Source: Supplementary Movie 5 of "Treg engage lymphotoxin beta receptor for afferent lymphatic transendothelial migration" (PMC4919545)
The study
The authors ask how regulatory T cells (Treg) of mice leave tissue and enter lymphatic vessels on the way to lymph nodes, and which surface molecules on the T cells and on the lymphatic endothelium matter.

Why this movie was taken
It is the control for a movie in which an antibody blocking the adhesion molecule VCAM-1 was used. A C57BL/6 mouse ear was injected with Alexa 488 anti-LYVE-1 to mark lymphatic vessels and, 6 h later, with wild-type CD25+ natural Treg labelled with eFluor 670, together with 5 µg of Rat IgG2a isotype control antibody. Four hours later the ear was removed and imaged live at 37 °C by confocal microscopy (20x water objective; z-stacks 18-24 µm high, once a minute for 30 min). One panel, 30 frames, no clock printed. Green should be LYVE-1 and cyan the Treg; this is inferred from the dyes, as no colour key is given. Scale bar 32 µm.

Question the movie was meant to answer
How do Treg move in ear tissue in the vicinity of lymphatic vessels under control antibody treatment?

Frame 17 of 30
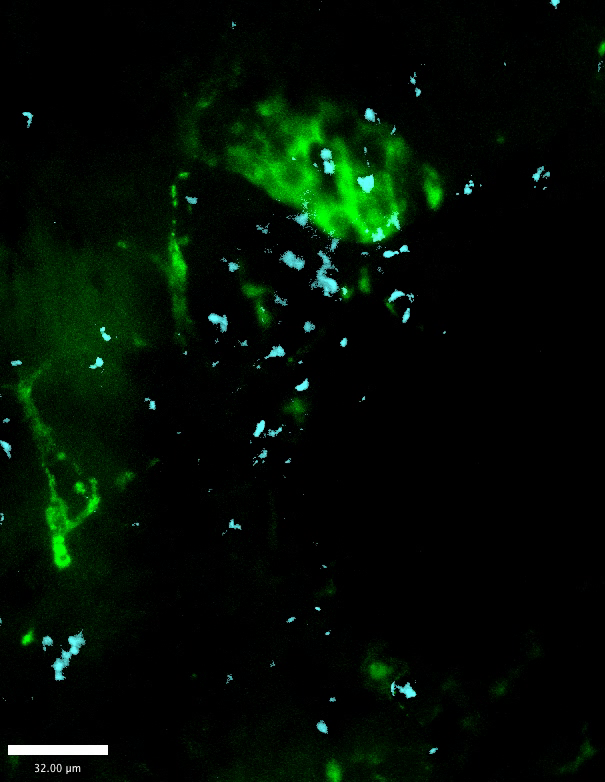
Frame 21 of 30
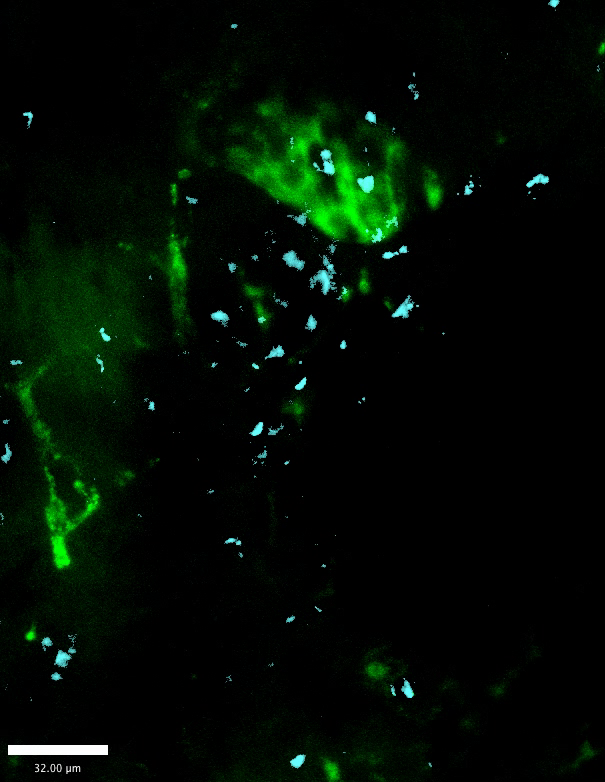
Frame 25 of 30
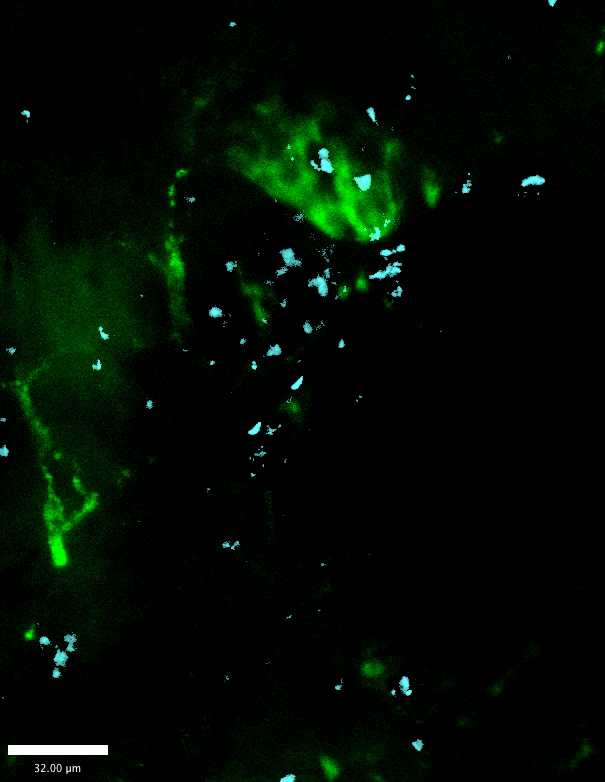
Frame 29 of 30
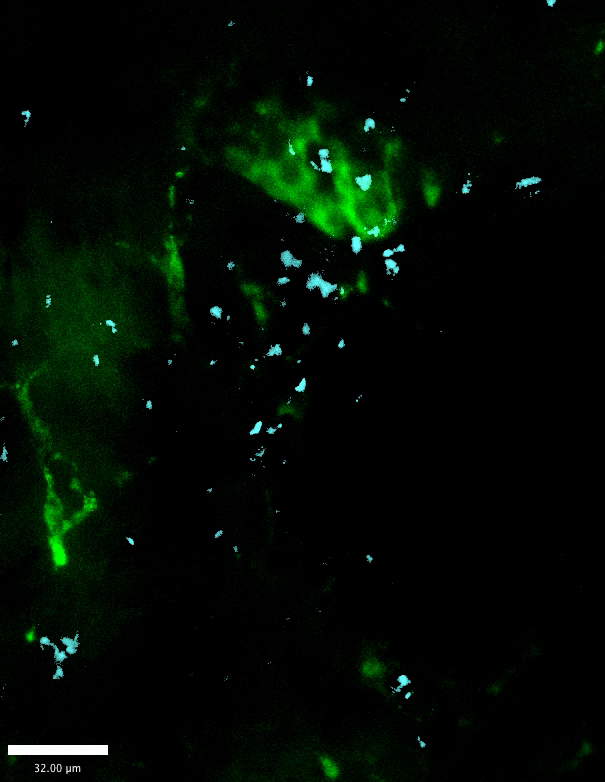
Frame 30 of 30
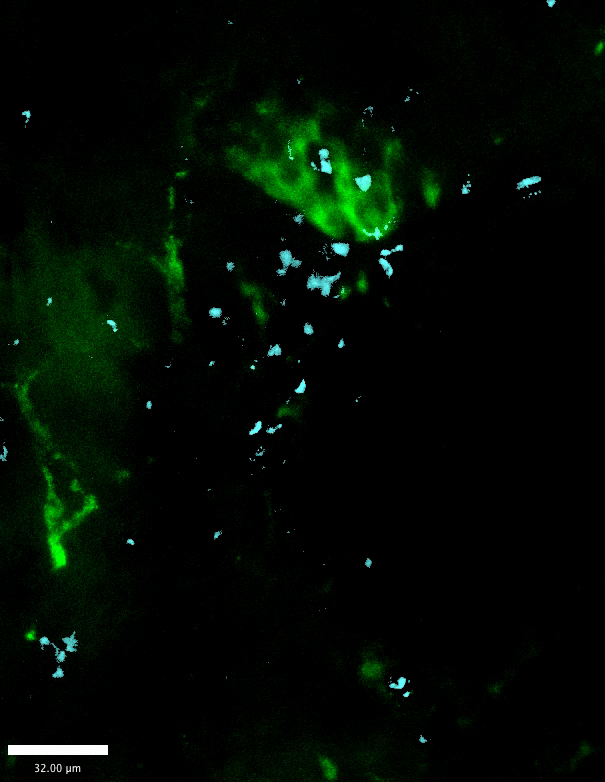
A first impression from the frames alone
A Treg contacts the wall, flattens within a minute, then slides along the outside instead of entering. The frames show signal left at the crowd's outer edge becoming a compact body, reaching the margin at about frame 27-28, lying flat along it at frame 28, then becoming compact again and shifting several micrometres along the outer edge in frames 29-30. Established knowledge: T cells can crawl on endothelium before crossing it. Inference: this may be a search along the outer, tissue-facing side for a permissive site, with adhesion being reversible. It is the only clear approach-to-contact sequence in the movie, so it is the best candidate for a step that VCAM-1 blockade could alter.

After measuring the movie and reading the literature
The flattening Treg was probably two overlapping cells
One regulatory T cell moves up to the edge of a lymphatic vessel and away again within about two minutes, and its apparent "flattening on the wall" is probably its overlap, in a flattened image, with another labelled body that had been at that edge all along.

First, what could not be tested. The movie is a projection of 18-24 um with 3-um slices, so touch cannot be told from passage above or below. There is no junction marker. An outline-fit test was run and failed to discriminate. Everything below concerns one event.

The first reader proposed that a Treg touches a lymphatic wall, flattens within a minute and slides along the outside, perhaps seeking an entry site. The movement is real. A bright cell travels from beside a small LYVE-1-positive spot to the vessel's lower margin at frames 27-28. Its median distance to the margin goes from 13 um at frame 24 to about -1 um at 28, then 1.4 and 2.9 um. Fixed bodies jitter by about a micrometre or less.

The flattening is probably overlap, about 80% likely. A second labelled body lies at that stretch of rim in 30 of 30 frames. The mobile cell at frame 27 plus this patch measure 30.4 um2; the frame-28 body measures 29.6 um2, and the sum agrees within 3% at four of four thresholds. The frame-28 body has two bright lobes with a dip between, and the patch keeps its recognisable intensity pattern (correlation 0.75; 95th percentile of 31 unrelated bodies 0.68).

Several measurements do not favour this reading. Using the cell's area at frame 26 or 29 instead, the sum misses by 18% and 24%. A single spread ellipse fits the frame-28 outline as well (0.81) as cell plus patch (0.83), and unrelated outlines reach 0.79. Some true spreading therefore remains possible.

Sliding is not established. Steps around frame 28 are 5.2, 4.2, 3.6 and 5.1 um/min: a mild slowing, no arrest. The cell skirts the margin for two frames while its distance grows, and the movie ends. Adhesion, search for a portal and any role of VCAM-1 are untested.

In the five other movies I saw no flatten-and-slide case by eye; Movie 2 has one cell that leaves a vessel edge and returns. The anti-VCAM-1 movie is too crowded to score.

The paper plots pooled distance and speed (Fig. 8l), counts touching cells (Fig. 3h) and shows slowing on cultured endothelium (Fig. 5d), but no single contact in the ear. The nearest paper I opened reports dendritic cells arresting on lymphatic endothelium and sometimes detaching. What is left is a possible brief touch by one Treg: ordinary, and no evidence for a new step.

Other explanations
1) True spreading on the wall, possibly over the patch, then detachment. For: single-ellipse fit 0.81; mild minimum in speed; area failing to match frame 29. Against: two lobes, retained patch pattern, area match with frame 27. About 15% for substantial spreading.
2) Passage above or below the wall without touching. For: projection only, overlap with LYVE-1, no arrest. Against: nothing direct. About 50%; compatible with the overlap explanation.
3) Identity swap at frame 28 (incomer stays, patch body leaves). For: they merge, and the patch changes shape (its correlation with frame 27 falls to 0.67 at frame 29, no higher than the null 95th percentile, and is 0.73 at 30). Against: dim body still at (375-377,231-232), bright one leaves. About 10%. The link between frames 24 and 26 is also unsure, as two bodies lie close.
4) Drift or spliced frames. Against: checks. About 1%.
5) Bleaching and clipping of dim parts: labelled area falls from 13,546 to 5,211 px over the movie. It shapes all outlines, but is gradual and cannot make a one-frame change.

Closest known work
Nearest: PMC11294460 (passages opened). Dendritic cells move over lymphatic endothelium, arrest 3-15 min, cross mainly at multicellular junctions, and 6% of wild type detach after arrest (in culture). Same: the proposed search, adhesion and detachment. Different: dendritic cells, junction marker, hundreds of events. Left as new here: only a possible brief touch by one Treg in the ear, itself unproven.
PMC4919545 (source, opened): touching counts and slowing on LEC.
PMC8161367 (review, passages opened): approach and entry through flaps and fenestrated basement membrane.
PMC6440485 (passages opened): T cells patrol and arrest inside ear lymphatic capillaries.
PMC5431648 (passages opened): T cells cross LEC basal to apical in vitro.
PMC8167051 (abstract opening only, not opened): neutrophils crawling under blood endothelium.

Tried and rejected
A check distances (about 200 px) came from the wrong green component and were discarded. In a check the frame-27 cell was joined to a fixed doublet and part of the patch remained in the frame-28 outline; corrected in a check. The outline-fit argument of the first draft is withdrawn: with rotation and controls it does not separate overlap from a spread cell. The claim that speed shows no change at contact is narrowed to 'no arrest'. Automatic motile-blob comparison found none in Movie 6 (script error); transient-signal fractions were not used, as crowding and resolution differ.

